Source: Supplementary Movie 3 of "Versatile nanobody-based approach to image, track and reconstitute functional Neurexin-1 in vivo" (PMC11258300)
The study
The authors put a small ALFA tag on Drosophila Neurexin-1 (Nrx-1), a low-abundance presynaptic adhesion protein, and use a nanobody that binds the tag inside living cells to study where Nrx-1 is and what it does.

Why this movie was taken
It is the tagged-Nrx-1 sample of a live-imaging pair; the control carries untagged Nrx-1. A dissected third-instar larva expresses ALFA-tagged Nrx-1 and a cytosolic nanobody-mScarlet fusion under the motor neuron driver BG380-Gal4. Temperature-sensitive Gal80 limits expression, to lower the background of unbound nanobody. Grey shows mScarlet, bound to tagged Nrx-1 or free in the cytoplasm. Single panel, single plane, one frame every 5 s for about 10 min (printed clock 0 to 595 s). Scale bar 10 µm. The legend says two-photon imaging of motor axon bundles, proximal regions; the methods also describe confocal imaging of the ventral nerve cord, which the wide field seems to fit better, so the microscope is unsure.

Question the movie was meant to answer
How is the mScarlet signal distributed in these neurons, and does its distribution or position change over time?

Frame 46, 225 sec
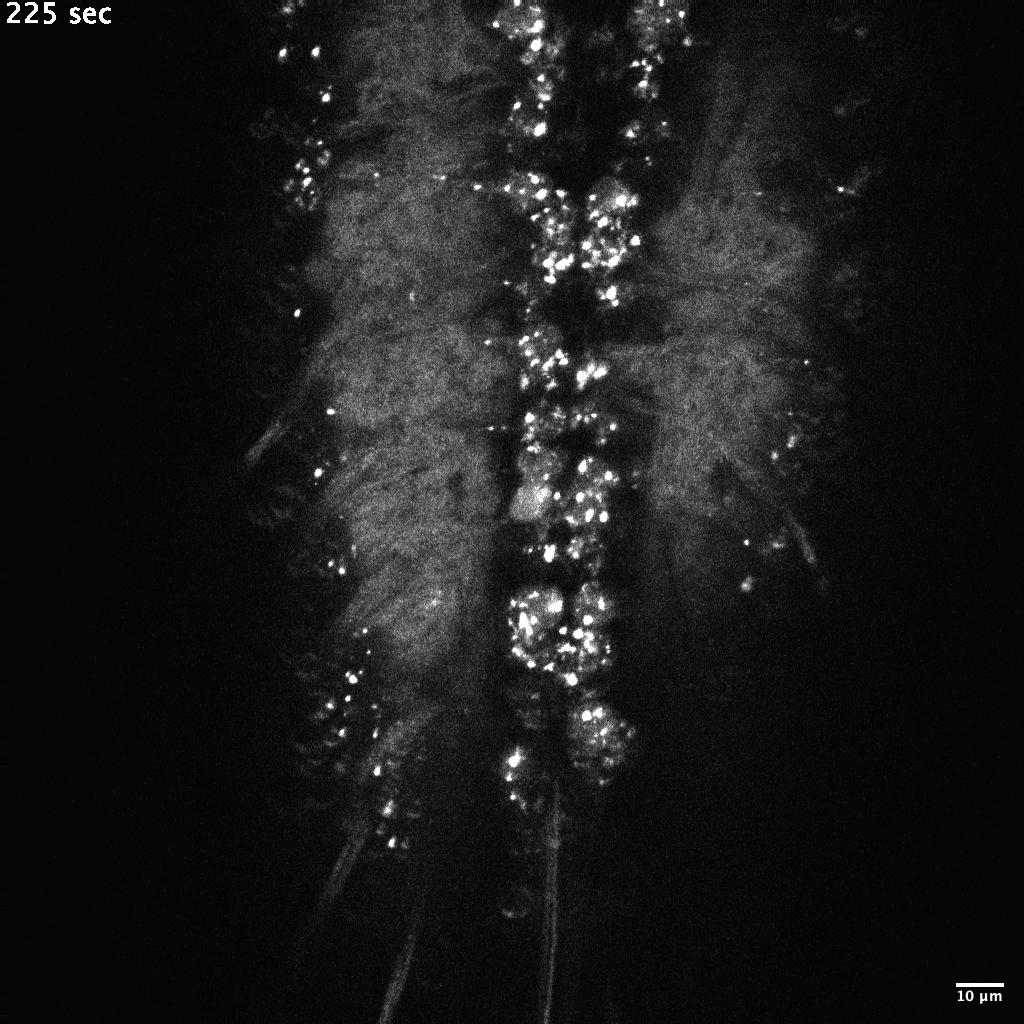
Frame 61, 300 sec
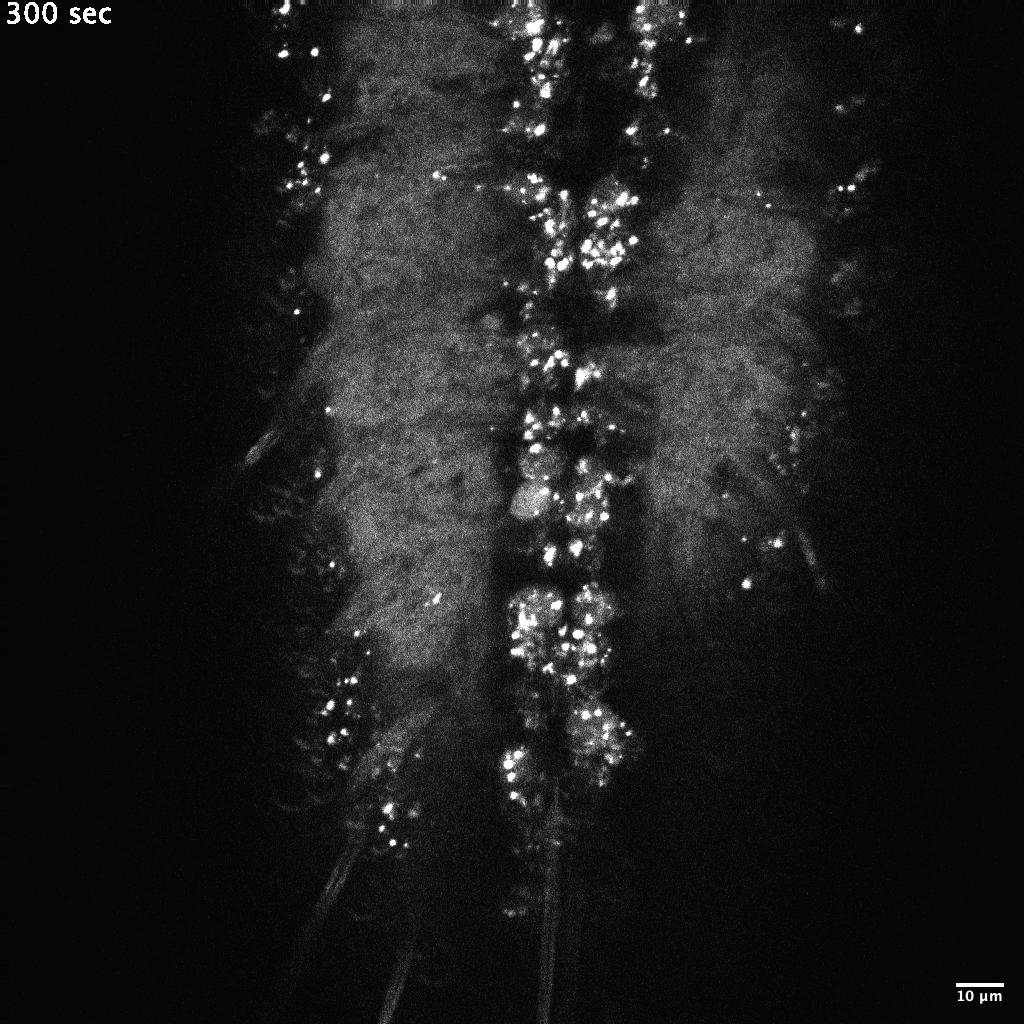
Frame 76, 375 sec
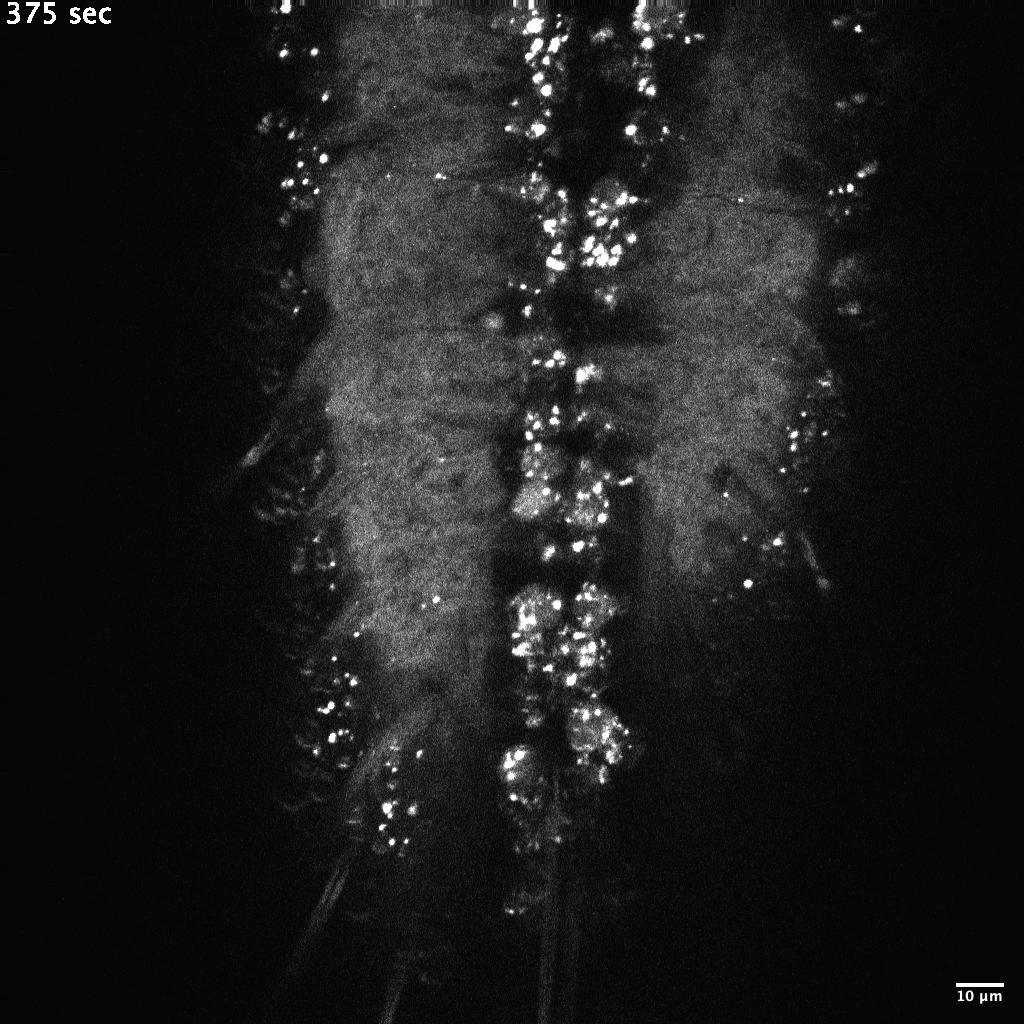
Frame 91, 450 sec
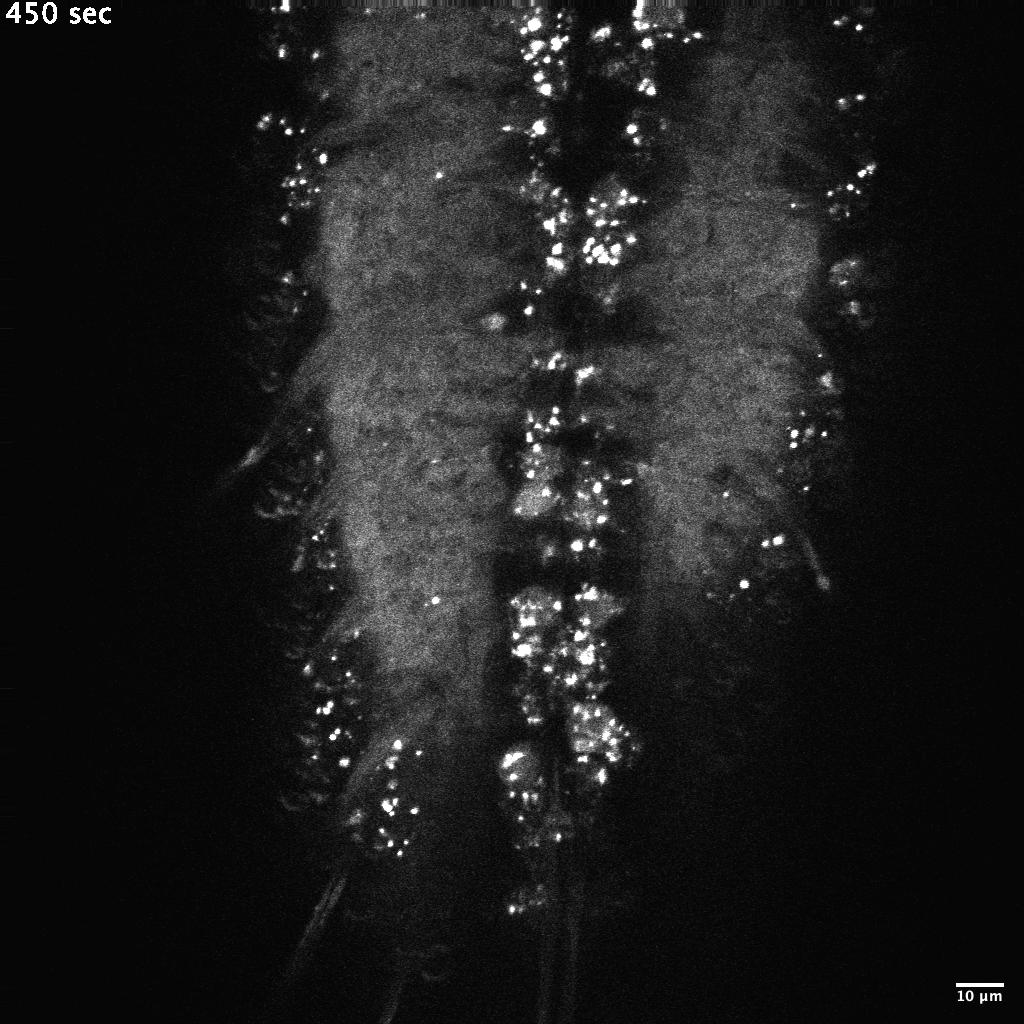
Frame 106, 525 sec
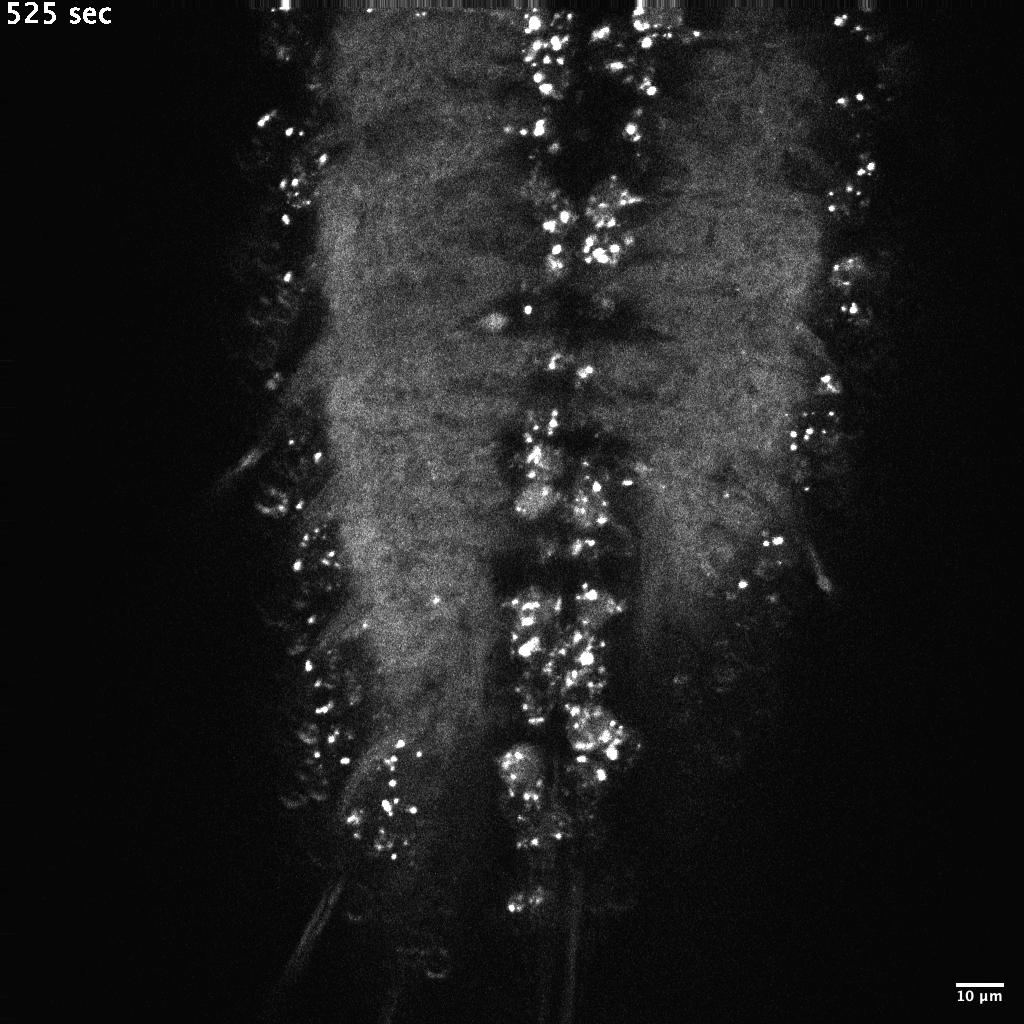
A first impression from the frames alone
One tagged-Nrx-1 carrier runs in, parks for about a minute, returns to its start and turns inward again. Tracked in the notes: the carrier goes about 9 µm inward, rests within half a micrometre, runs back about 9 µm along the same fibre, then moves 4-5 µm inward again. A neighbouring punctum stays put, so tissue drift does not explain it. Known from other work: opposing motors on one cargo, as on late endosomes, produce such reversals. Inference: some central Nrx-1 carriers are shuttled or patrol a neurite and are not delivered one way. The unusual part is the near-complete return to the starting site after a long pause, which suggests preferred stopping sites such as branch points or microtubule gaps. It is a single carrier, fibre polarity is unknown, and a free aggregate hitching on an endosome is not excluded.

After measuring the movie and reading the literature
A neurexin-tagged particle shuttles along one nerve fibre
In a live fly larva nerve cord, one bright particle marking the tagged synapse protein neurexin ran about 8 µm inward along a fibre, stayed for over a minute and a half, ran back slightly past where it had started, and turned inward again.

What cannot be tested comes first: this movie has no marker for microtubule polarity, motor, organelle or neurite type, it is one plane at 5 s intervals, and the event is one particle (n = 1).

Neurons move membrane cargo with motors that pull in opposite directions, so run, pause and reversal are expected. The question was whether one tagged-neurexin particle really does this here.

It does. On a transverse fibre at the right of the anterior neuropil, a bright spot rests near x 784, runs 8.3 µm towards the midline in 25 s, stays for about 105 s, runs 9.8 µm outward in 35 s, and moves about 4.5 µm inward before fading. Surrounding tissue drifts by at most half a pixel. Intermediate positions are visible on both runs, and each end is at background while the spot is at the other, so two puncta taking turns is unlikely. Weak points remain: brightness is clipped, the spot dims for two frames during the outward run, and the static neighbour is replaced by another spot at about frame 80. Against the first account, the stay is longer than a minute and the return overshoots by 2.4 µm. Dimmer frames suggest earlier to-and-fro movement.

The best explanation, inferred, is a carrier with opposing motors. Such motors suffice in vitro (PMC10662051), and pausing then reversing at microtubule ends is shown for vesicle precursors in worm axons (PMC7873188), the nearest known result. A single motor on mixed-polarity microtubules, or an overexpression aggregate on a moving organelle, would look the same. Preferred stopping sites are not supported by one particle.

Frequency is unresolved. No other stretch examined gave a full round trip (0 of 7 in this movie; 0 of 6 in Movie 4), and 0 of 3 long tracks in Movie 1 reversed. But tracking flagged smaller reversals in 13 of 27 non-midline pieces, this one included, many in crowded places where spots can be swapped. I therefore claim neither rarity nor commonness. The untagged Movies 2 and 5 show no such movers, but their detection sensitivity was not tested.

Fig. 6 and Supplementary Fig. 16 show only direction-sorted examples. The peer review file already records a reviewer seeing backward and forward movement, and the authors' reply that motor and sensory axons are mixed. One particle reversing on one fibre is not explained by that mix. This small point is what is left as new; the behaviour itself is well known.

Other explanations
1. Two puncta entering focus in turn: about 5%. Seen against it: intermediate positions on both runs and exclusive occupancy. Not fully closed: 5 s frames, one plane, clipped brightness, dimming at frames 87-88.
2. Fibre or tissue sliding: about 1%. Drift at most 0.5 px.
3. Hairpin or branch of the same neuron, so that a one-way carrier appears to reverse: about 5-8%; not separable in one plane.
4. Overexpression or nanobody aggregate attached to a motile organelle: about 35-40%, fits the same motion. UAS-Nrx-1-AT is overexpressed; reviewers raised it and the authors call the particles aggregates. No test possible here.
5. Mixed-polarity microtubules with one motor type: about 20%; neurite identity and polarity unknown.
6. Preferred stopping sites (the first reader's unusual part): not supported. Rests near x 784 (frames 57-59) and 781-785 (frames 94-98) come from one particle in a 12 µm stretch; no chance model was run and none would be convincing with n = 1. Nearness of the inner stay to two stationary puncta is suggestive only.

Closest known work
Nearest, PMC7873188 (opened): synaptic vesicle precursors in living C. elegans motor axons pause at microtubule ends, and some reverse there. Same: pause then reverse on one neurite. Different: organism and cargo; stop sites defined from many vesicles. Left as new: only that one Nrx-1-AT/mScarlet particle in a fly nerve cord does this.
PMC11258300 (source, opened): two-way population of Nrx-1 puncta; no single-particle reversal analysis found.
PMC10662051 (opened): dynein and kinesin-3 vesicles show runs, pauses and reversals in vitro without regulators; mechanism, not neurexin.
PMC8025234 (opened): Rab2 precursors move both ways in fly larval motor axons at about 0.4-1.1 µm/s; directions scored separately, no neurexin in passages read.
PMC12772503 (opened): Rab2, Syd and RUFY in dynein-dependent dense core vesicle transport in fly neurons; no matching reversal passage found.
PMC9718525 (opened): two-way traffic and pausing of NPY, LAMP1 and RAB7 organelles in mouse cortex.
PMC6837583 (not opened, abstract opening only): endosomal sorting of neurexin.
Gap: the mouse neurexin transport studies cited by the reviewer (Neupert 2015, Klatt) were not read; a search for the first did not return it.

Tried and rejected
Wrong band in the first kymograph (y 240-300), corrected to y 185-215.
Reversal frequency: automatic tracking gave 27 non-midline track pieces over 4 µm, of which 13 (including this carrier) were flagged with at least one reversal over 2 µm; of the 3 longest (over 9 µm), only this carrier (1 of 3) was flagged. Many of the flagged pieces lie in crowded lateral clusters where spots may be swapped, so I reject any rate. This also means I cannot call reversal rare; small reversals may be common.
Other stretches: 0 of 7 in Movie 3 gave a full round trip, but 2 of 7 showed back-and-forth of about 2-3 µm. 0 of 6 in Movie 4, one with about 2 µm.
Control comparison: 3-461 above-threshold changing pixels per block in Movie 5 against about 16,000 in Movie 3. Most Movie 3 pixels are soma puncta, not neuropil movers, and Movie 5 has bright diffuse signal; no synthetic spot was inserted to test sensitivity.
Not run: Movie 6 measurement, stop-site chance model, polarity or organelle identity (no marker).
Eight literature searches returned no openly available neurexin single-particle reversal study.

